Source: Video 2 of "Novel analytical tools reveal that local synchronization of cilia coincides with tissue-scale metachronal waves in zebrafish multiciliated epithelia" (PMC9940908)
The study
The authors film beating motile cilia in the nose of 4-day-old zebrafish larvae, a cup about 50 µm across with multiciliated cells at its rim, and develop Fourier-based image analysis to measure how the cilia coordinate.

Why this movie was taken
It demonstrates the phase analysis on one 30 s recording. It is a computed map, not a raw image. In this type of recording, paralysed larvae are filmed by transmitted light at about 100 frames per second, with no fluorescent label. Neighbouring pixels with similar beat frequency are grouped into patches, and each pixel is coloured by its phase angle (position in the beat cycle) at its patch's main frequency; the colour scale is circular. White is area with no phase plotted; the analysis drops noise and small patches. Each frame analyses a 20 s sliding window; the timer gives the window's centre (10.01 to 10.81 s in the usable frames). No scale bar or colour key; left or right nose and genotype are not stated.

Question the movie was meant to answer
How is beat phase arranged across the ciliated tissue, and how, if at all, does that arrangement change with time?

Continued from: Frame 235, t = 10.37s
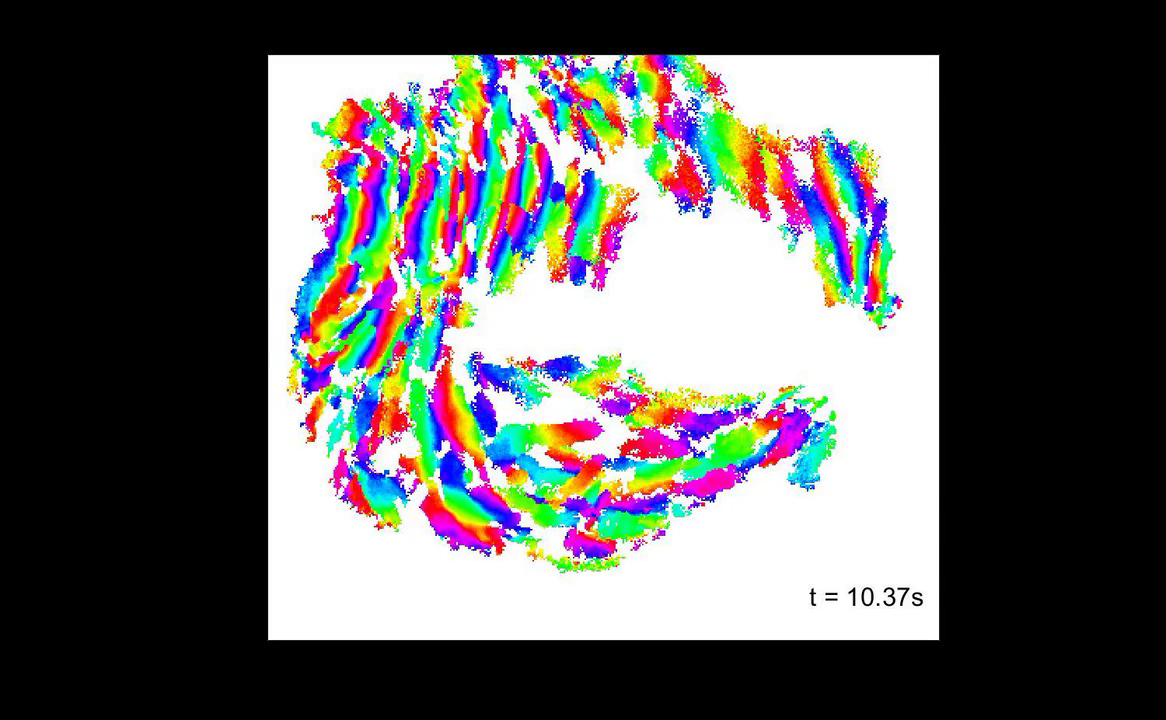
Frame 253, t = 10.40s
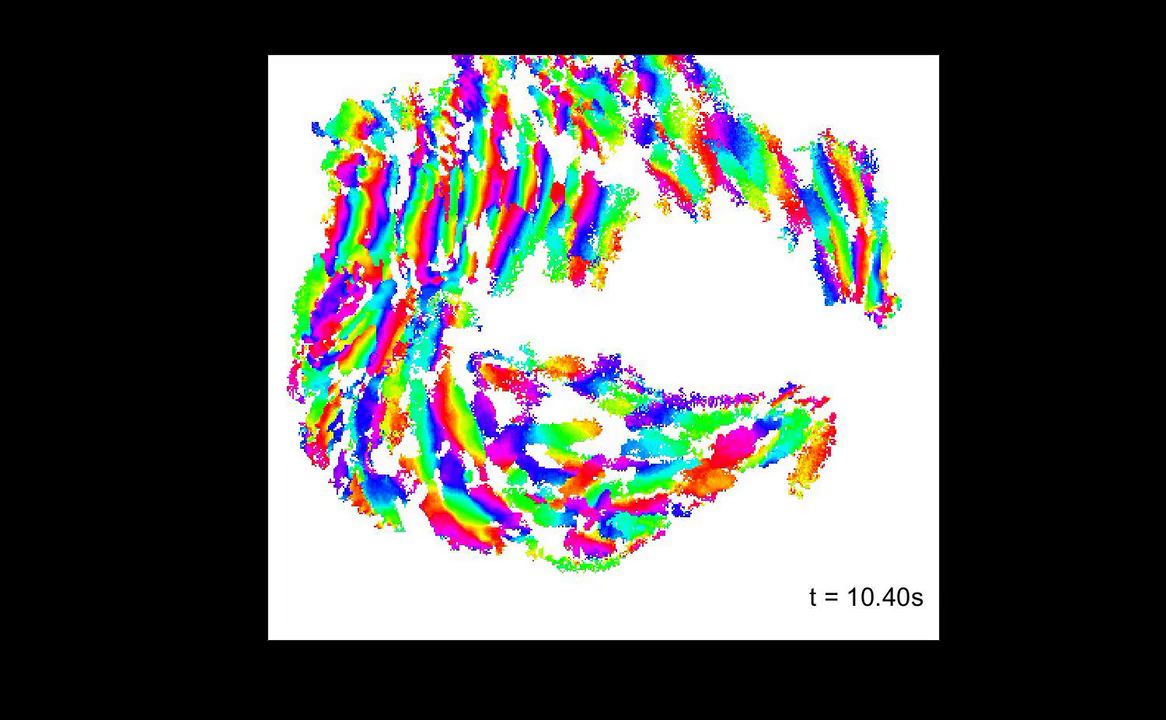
Neighbouring groups of cilia slipped out of step again, and one such border runs inside the oblique bands. Below the flank's seam, the outer oblique bands advanced about a quarter cycle per sample and ended a quarter short, while the inner ones, nearer the curved strip, advanced about 0.28 and ended about a sixth short. The oblique bands therefore probably contain two rhythms rather than one.

On the lower arm, the oval patch flipped by just over half a cycle per sample while its outer neighbour advanced about 0.4. They passed through opposition and then closed to within about a quarter of a cycle, so coupling across this border is probably weak too.

A patch on that arm's inner edge stepped unevenly, probably because its assigned frequency switched between near-identical windows. Fine bands filled in on the outer lower flank, plausibly by regrouping rather than recruitment. Elsewhere the regional rhythms and band spacing held.

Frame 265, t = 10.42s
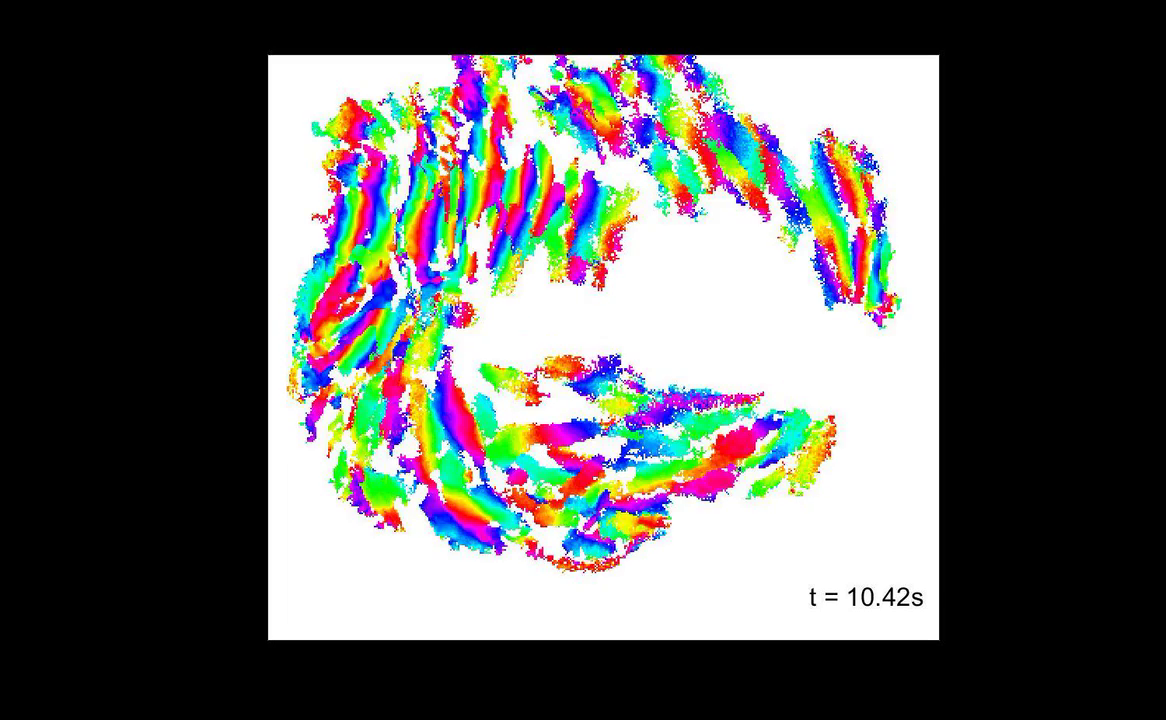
Neighbouring groups of cilia on the lower arm kept sliding past one another. The oval patch flipped by just over half a cycle at each sample and returned near its starting phase, while its outer neighbour advanced about 0.4 and closed the remaining gap, so the two now nearly match. This match looks like a passing alignment of two rhythms rather than new coupling, and continued drift would confirm that. The curved strip and bottom edge advanced about a third of a cycle per sample, as before.

On the outer flank, the edge, its nested patch and the adjoining oblique bands stepped slightly backward, then forward by about a quarter cycle. Cilia are unlikely to reverse together for one sample, so the analysis probably reassigned their frequency between windows; the usual quarter-cycle step resumed at once.

The fine bands that had filled in on the outer lower flank were largely lost, favouring threshold crossing or regrouping over recruitment. Elsewhere, band orientation and spacing held.

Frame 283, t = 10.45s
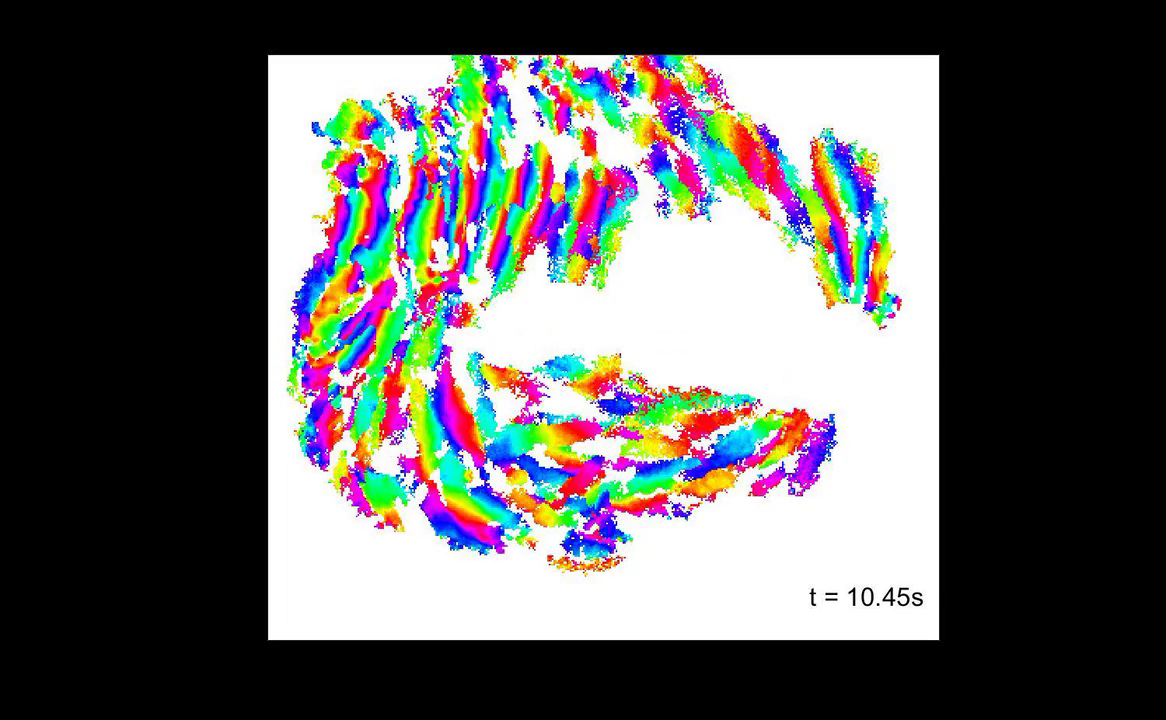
Two groups of cilia on the lower arm that had just come into step drifted apart again, so their match was a passing alignment of separate rhythms, not new coupling. The oval patch flipped by just over half a cycle at each of the three samples, while its outer neighbour advanced about 0.4 each time. From near agreement, they are now about a third of a cycle apart, having separated by an eighth of a cycle per sample, as two weakly coupled oscillators with different frequencies would.

The curved strip and the far stretch leading to the thinner arm's tip again completed about one cycle, while the tip and the main upper flank kept flipping.

On the outer flank, the edge and its nested patch twice advanced by roughly a quarter cycle, then stepped back together by about a third. This second shared reversal again points to frequency reassignment by the analysis, which probably treats them as one group. Patches regained on the outer lower flank and lost at the bottom bulge probably reflect threshold crossing or regrouping.

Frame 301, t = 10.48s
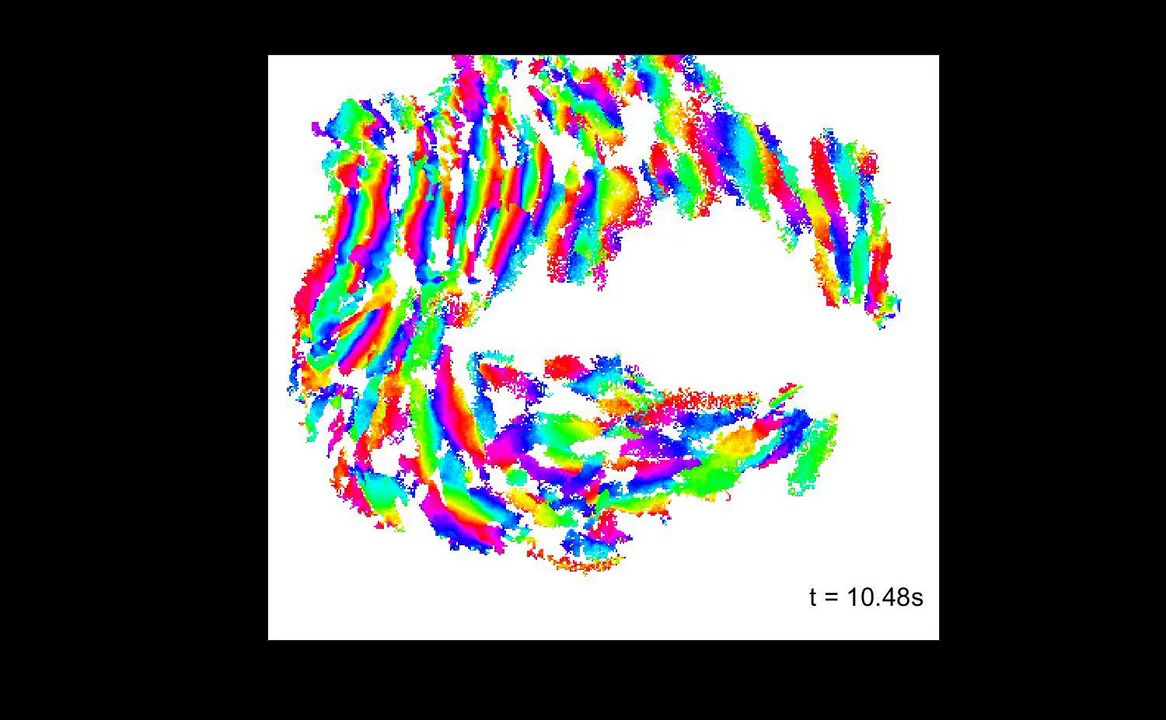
The thinner arm's outer end abruptly changed its phase layout in the first sample: the narrow parallel bands of the tip and the stretch leading to it gave way to broader blocks that then cycled intact. Cilia could hardly reorganise so fast within overlapping 20 s windows, so the analysis probably switched that patch to another frequency, at which the same cilia have a different phase pattern.

Two groups on the lower arm kept slipping past each other. The oval patch flipped by just over half a cycle at each of three samples, while its outer neighbour advanced roughly 0.4. From a third of a cycle apart they passed through opposition and closed to about a quarter, at a steady pace, so coupling across that border is probably too weak to lock them. One inner-edge patch also flipped, while the thin column beside the curved strip kept the strip's three-sample cycle.

The outer flank edge and nested patch stepped forward, back, then forward together. The reversal differs from a forward step by roughly half a cycle, as a switch between adjacent frequency bins could produce, and the quarter-cycle step then resumed. This again points to the analysis rather than cilia reversing.

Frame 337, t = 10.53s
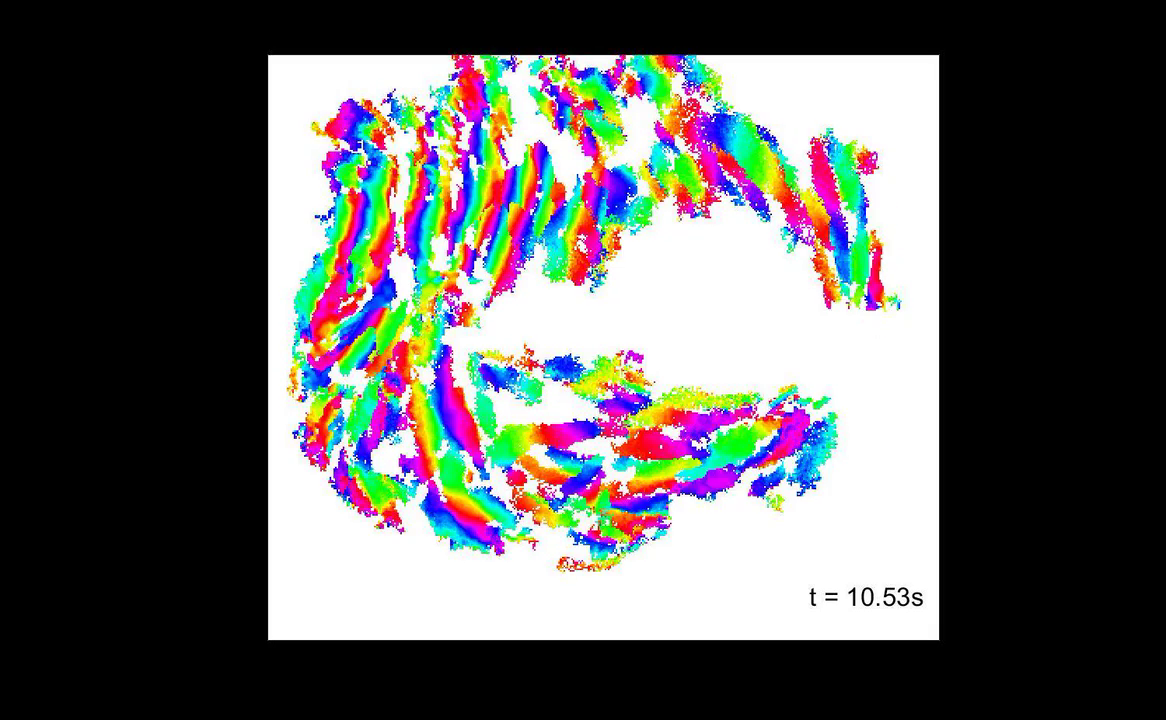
Cilia around the rim kept separate regional rhythms while largely holding their spatial order. Over six samples the segment partway along the thinner arm flipped by nearly half a cycle each time and returned almost to its starting pattern. The curved strip, its lens-shaped neighbour and the thin inner column instead ran through nearly two three-sample cycles. All three advanced 0.35 of a cycle five times, then took a last step of only about a tenth, ending about a tenth of a cycle behind with their bands intact. That shared short step probably means one frequency group, reassigned between windows, rather than cilia slowing abruptly. The bottom edge made a similar break three samples earlier, so it is not always grouped with the strip.

On the outer flank, the edge stepped forward by about a quarter cycle throughout, without a reversal, supporting the view that its earlier reversals were analytical.

The lower arm's oval patch broke its half-cycle flipping midway, as did the arm's tip, and then resumed it. The oval and its outer neighbour ended nearly opposite, but the break means I cannot follow a smooth drift between them.

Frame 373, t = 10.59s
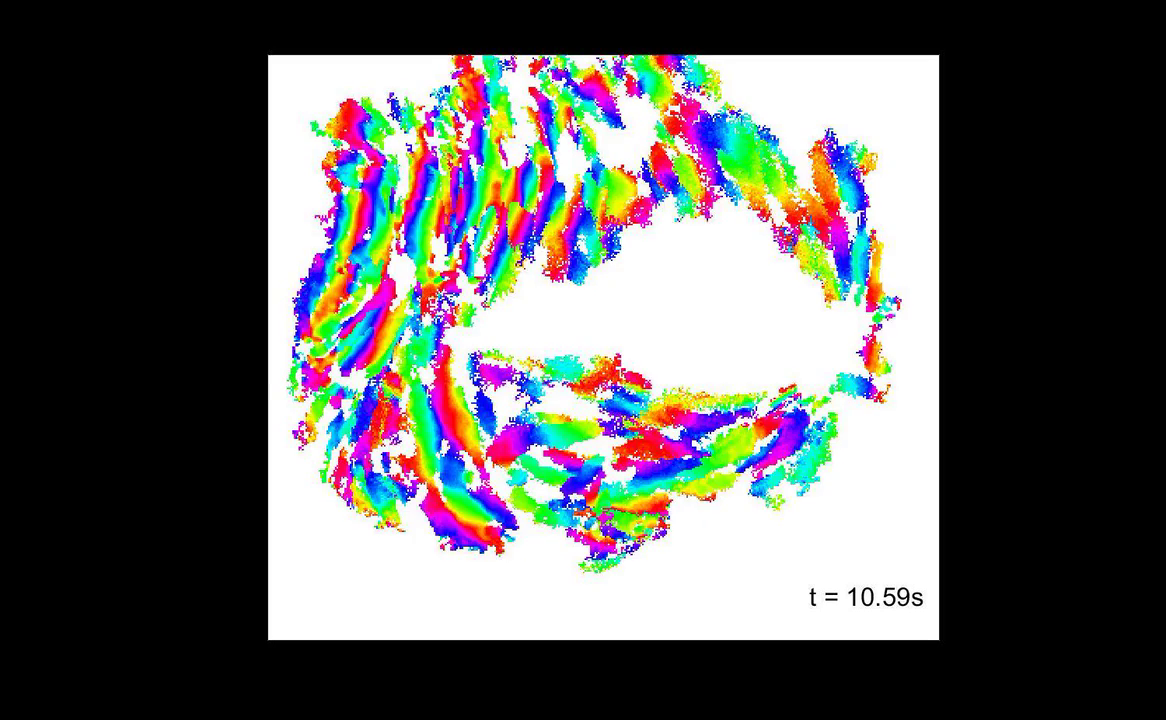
Cilia along the curved strip, its lens-shaped neighbour, the thin inner column and the bottom edge kept a shared rhythm, now slightly faster in the map. Over six samples they advanced about 0.375 of a cycle each time, against 0.35 before the break, so they ended about a quarter of a cycle ahead of two full cycles with their mutual phase order intact. The earlier short step therefore marked a lasting change in the frequency assigned to this group. Its spectrum probably has two close peaks, since the cilia's own beat could hardly shift in one step within overlapping 20 s windows.

Beside them, a patch at the start of the lower arm again stepped by about three quarters of a cycle, recurring after roughly four samples. It is close to double the strip's step, so it may be a harmonic rather than an independent rhythm.

The outer flank edge paused for one sample and then resumed its quarter-cycle steps, probably another reassignment. Signal reappeared in the gap between the arms, dropped out once and returned, nearly closing the ring. Cilia there are therefore probably beating near the analysis threshold, not newly recruited.

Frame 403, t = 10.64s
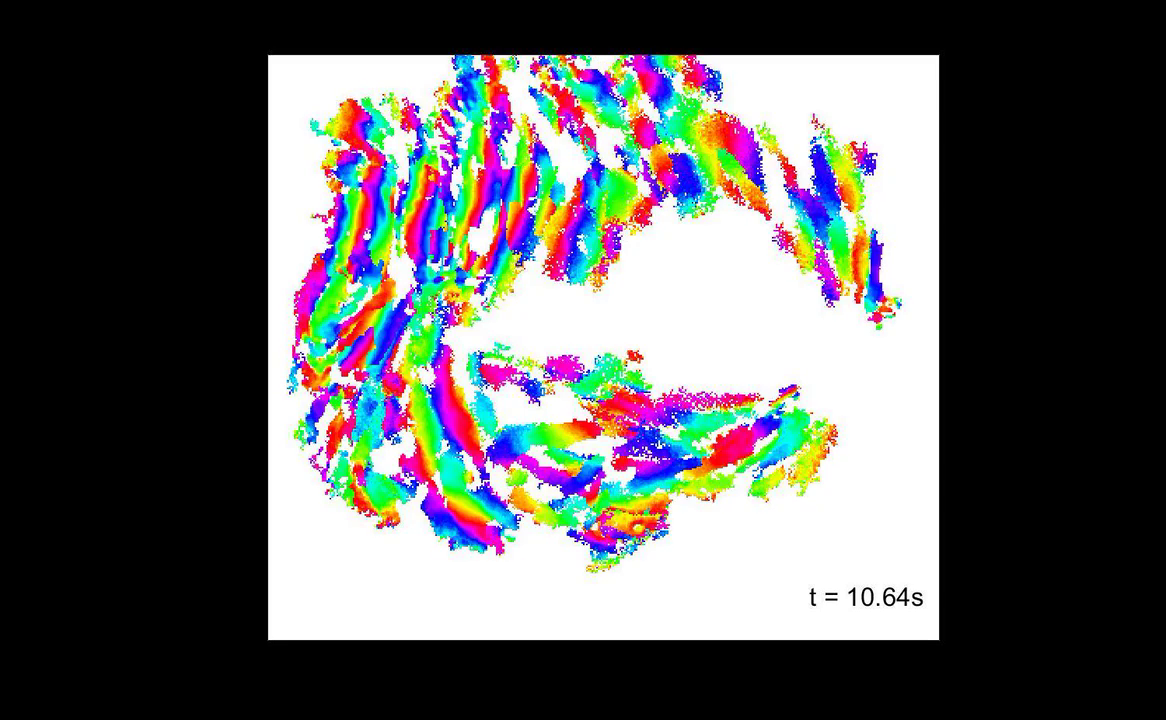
Cilia along the curved strip and the thin inner column kept one rhythm. Over five samples both fell about a tenth of a cycle short of two cycles, advancing by the same 0.375 of a cycle per sample as in the previous interval. The faster rate adopted at the break has therefore persisted and is not a one-sample artefact, although what changed is probably which frequency peak the analysis follows.

Beside them, the band at the start of the lower arm again advanced by about three quarters of a cycle and recurred after four samples. Its step is about double the strip's, so a second harmonic remains possible and its apparent slip against the strip alone is weak evidence for uncoupling.

In the thinner arm, the middle segment flipped by about half a cycle per sample and ended opposite.

Signal bridging the two arms vanished at once and stayed absent, probably below threshold rather than because cilia stopped.

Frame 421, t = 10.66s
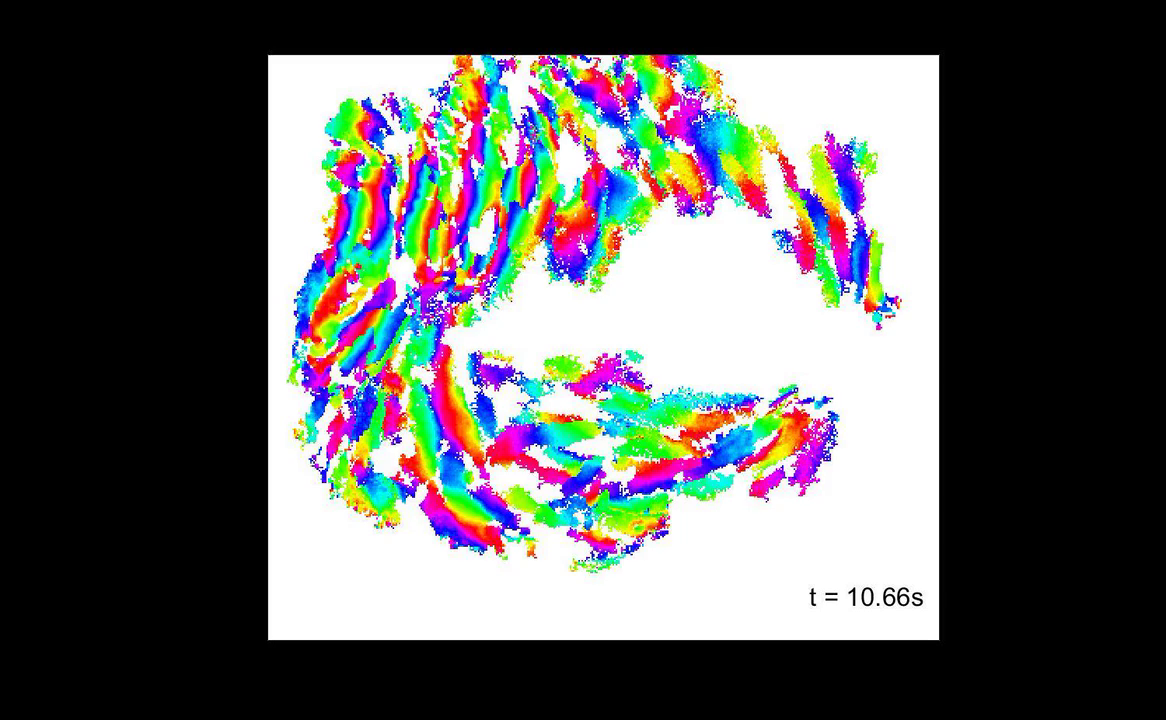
Cilia in the lobe inside the upper flank probably carry two rhythms of similar strength, because their phase map switched abruptly. At the start and in the first new sample, phase ran across the lobe in upright bands. From the next sample it ran mainly from its upper part toward its inner margin, and that layout persisted as phase advanced by about 0.4 of a cycle. Sliding a 20 s window by about 10 ms can hardly record cilia reorganising, so the patch's main frequency was probably reassigned. Overlapping cilia or a rhythm drifting within the window could supply the two components. Band orientation can therefore depend on the frequency chosen.

The curved strip slightly overshot a full cycle in three samples. The stretch leading to the thinner arm's tip no longer kept step with it: its pixels jumped unevenly, by small amounts, as if regrouped. The tip and the main upper flank flipped with their bands intact. The outer flank edge and nested patch advanced together by about a quarter cycle per sample, without reversal, supporting a shared rhythm.

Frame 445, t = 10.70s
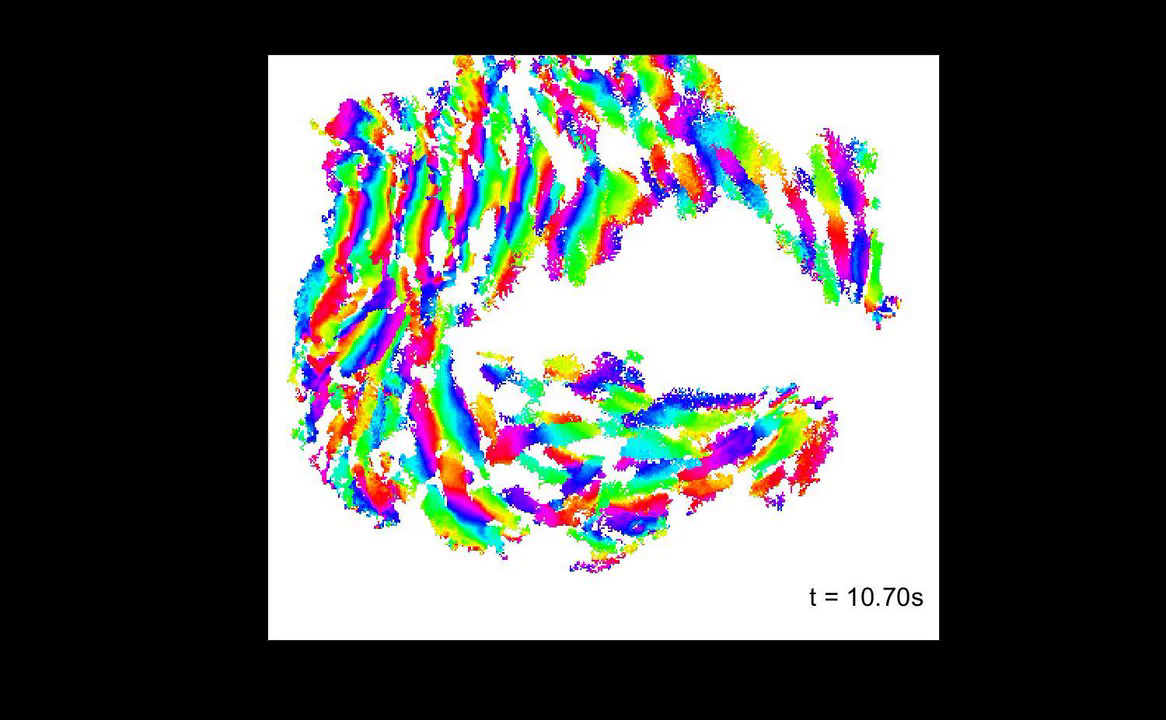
Cilia in the lobe inside the upper flank probably do carry two rhythms of nearly equal strength, because their phase layout switched back. For three samples the lobe kept its gradient toward the inner margin, advancing by about 0.4 of a cycle each time. In the last, it abruptly regained steep bands nearly parallel to those of the neighbouring flank. Cilia would not be expected to reorganise and recover this fast, and a 20 s window would smooth such a change anyway. The analysis probably alternates between two competing frequency peaks, and pixels lost above the lobe at the same moment fit that regrouping.

Elsewhere, groups of cilia kept their separate rhythms. The outer flank edge and its nested patch advanced a quarter cycle per sample without reversal and returned to their starting phase after four. The curved strip completed one and a half cycles, ending opposite to where it began, while the lower arm's tip kept flipping by just over half a cycle. This slip again suggests weak coupling between regions.

